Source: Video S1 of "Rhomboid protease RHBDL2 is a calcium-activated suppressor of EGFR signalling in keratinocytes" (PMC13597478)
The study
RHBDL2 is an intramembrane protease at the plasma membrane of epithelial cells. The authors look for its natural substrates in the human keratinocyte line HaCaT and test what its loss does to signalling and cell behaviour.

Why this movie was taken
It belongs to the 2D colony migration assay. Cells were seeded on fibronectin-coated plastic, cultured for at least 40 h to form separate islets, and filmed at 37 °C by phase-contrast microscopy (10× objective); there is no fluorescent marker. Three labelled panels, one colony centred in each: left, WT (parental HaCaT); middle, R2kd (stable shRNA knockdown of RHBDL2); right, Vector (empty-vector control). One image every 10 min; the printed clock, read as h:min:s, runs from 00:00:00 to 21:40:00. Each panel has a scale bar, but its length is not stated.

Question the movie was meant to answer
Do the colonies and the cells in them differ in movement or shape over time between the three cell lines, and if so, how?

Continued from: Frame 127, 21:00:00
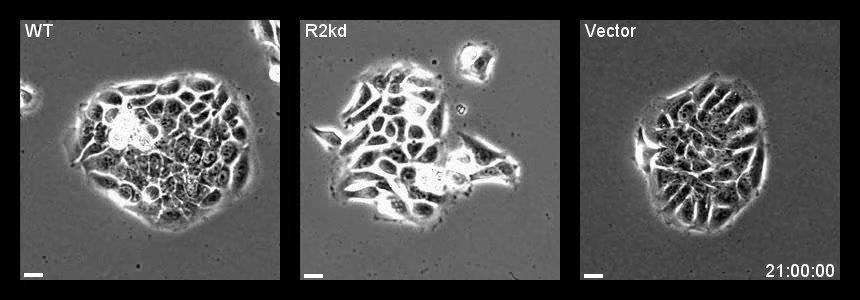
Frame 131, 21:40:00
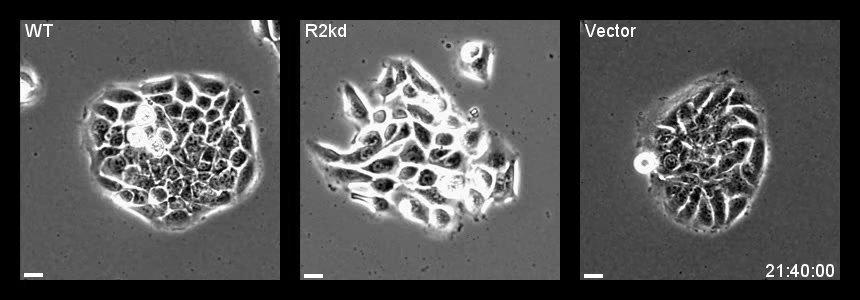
The R2kd islet gathers its loose parts back in, so the cell it seemed to be shedding at 21:00 was only overstretched. That cell shortens against the margin by 21:10, then lengthens with its neighbours into pointed tails by 21:20, probably because their rear adhesions hold while the body pulls away. On the leading flank, an upper edge cell spreads a ruffling lamella and the body closes in around the recovered island, whose outer edge hardly advances. The bridge has therefore become a broad contact. The opposite upper flank loosens instead, leaving one spindle cell partly separated by 21:40.

WT draws in its spindle-shaped edge cell and smooths its outline. Vector's marginal cell rounds into a smooth sphere by 21:40, which makes mitotic entry plausible again. Its curved peripheral cells form a pinwheel, the shape expected of the rotation that has carried its margin roughly 100° counterclockwise since about 13:00.

Across the film, only the R2kd islet repeatedly travels, reverses, breaks and rejoins. Vector rotates and WT slides one way and back, both without leaving their place, so the controls differ in how motion is organized rather than by lacking it. This fits faster, unstable polarity with weaker cohesion under load in R2kd, but one colony per line cannot establish cause.

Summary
HaCaT islets hold together through cell–cell junctions while edge cells pull on fibronectin; travel requires those pulls to be unbalanced. WT and Vector cells remodelled, rounded up and sometimes divided, but their islets stayed compact and in place for 21 h 40 min. They were not still inside: from about 13:00 Vector's margin cells circulated counterclockwise, turning roughly 100° by the end, and WT's slid about 30° the same way until about 19:10, then partly back.

The R2kd islet polarized within the first hour, when one broad lamella withdrew and cells on the opposite flank spread. It travelled until about 04:20, reversed by 06:50, pivoted and folded by 10:20, then set off again by 11:10. From 13:40, competing protrusions stretched it into a flask; the neck broke by 14:40, stranding two cells. The old front recoiled at 16:20 and the islet ran back. A second group of about three cells broke off by 19:30 but was recovered by 20:30. At 21:40 the islet was irregular, with spindle-shaped edge cells. Shifting protrusion, contraction of old fronts and tension across junctions would explain this, although no frame shows these forces directly.

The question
Yes, within this movie: the R2kd islet differs from both controls. Its centre follows a path of about four islet diameters but ends only a third of a diameter from its start, because reversals cancel; each control's centre stays within about a tenth of a diameter. R2kd changes leading edges over tens of minutes, and its cells shift between polygonal and spindle shapes. Its outline becomes a column (08:00), a flask (13:40), a lobed sheet (18:40) and a ragged, looser islet (21:40), and between 16:40 and the end the area it covers grows by about two thirds, including the recovered cells. The controls stay compact and end with nearly their starting area. They share this stability but not all behaviour, since Vector rotates far more than WT. The movie answers the question partly: one colony per line and no rescue leave reproducibility and causation open.

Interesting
1. Vector's motility is channelled into rotation, seen in both its margin and a landmark cell, with a pinwheel array at 21:40. Freely expanding T84 colonies rotate best when small and round, and less when large and irregular [PMC9943890]. R2kd also turns as it travels, so knockdown probably does not abolish turning but fails to confine motion within a stable outline. Confidence is high that Vector rotates, low that RHBDL2 controls it. Nuclear tracking could compare angular and translational speeds across many colonies matched for size and shape.

2. R2kd fronts often collapse within about 30 min into smooth, concave edges, while protrusion appears elsewhere. This suggests unstable polarity, perhaps from altered growth-factor or adhesion signalling. The collapse is clear, its mechanism a guess. Rac, RhoA and ERK reporters, ROCK or EGFR inhibition, and rescue with active versus catalytically dead RHBDL2 would test it.

3. R2kd contacts rupture under stretch, yet one stranded group rejoins, so adhesive ability is not abolished. In carcinoma cells RHBDL2 cleaves E-cadherin, and silencing it raised E-cadherin and slowed migration [PMC6928865]. A mobile, breaking islet is not what that would simply predict, so another substrate, cell context or excessive traction may dominate. Confidence is moderate for reversibility, low for cause. Traction microscopy with labelled E-cadherin and desmosomes, plus a dispase fragmentation assay, could separate weak junctions from high traction.

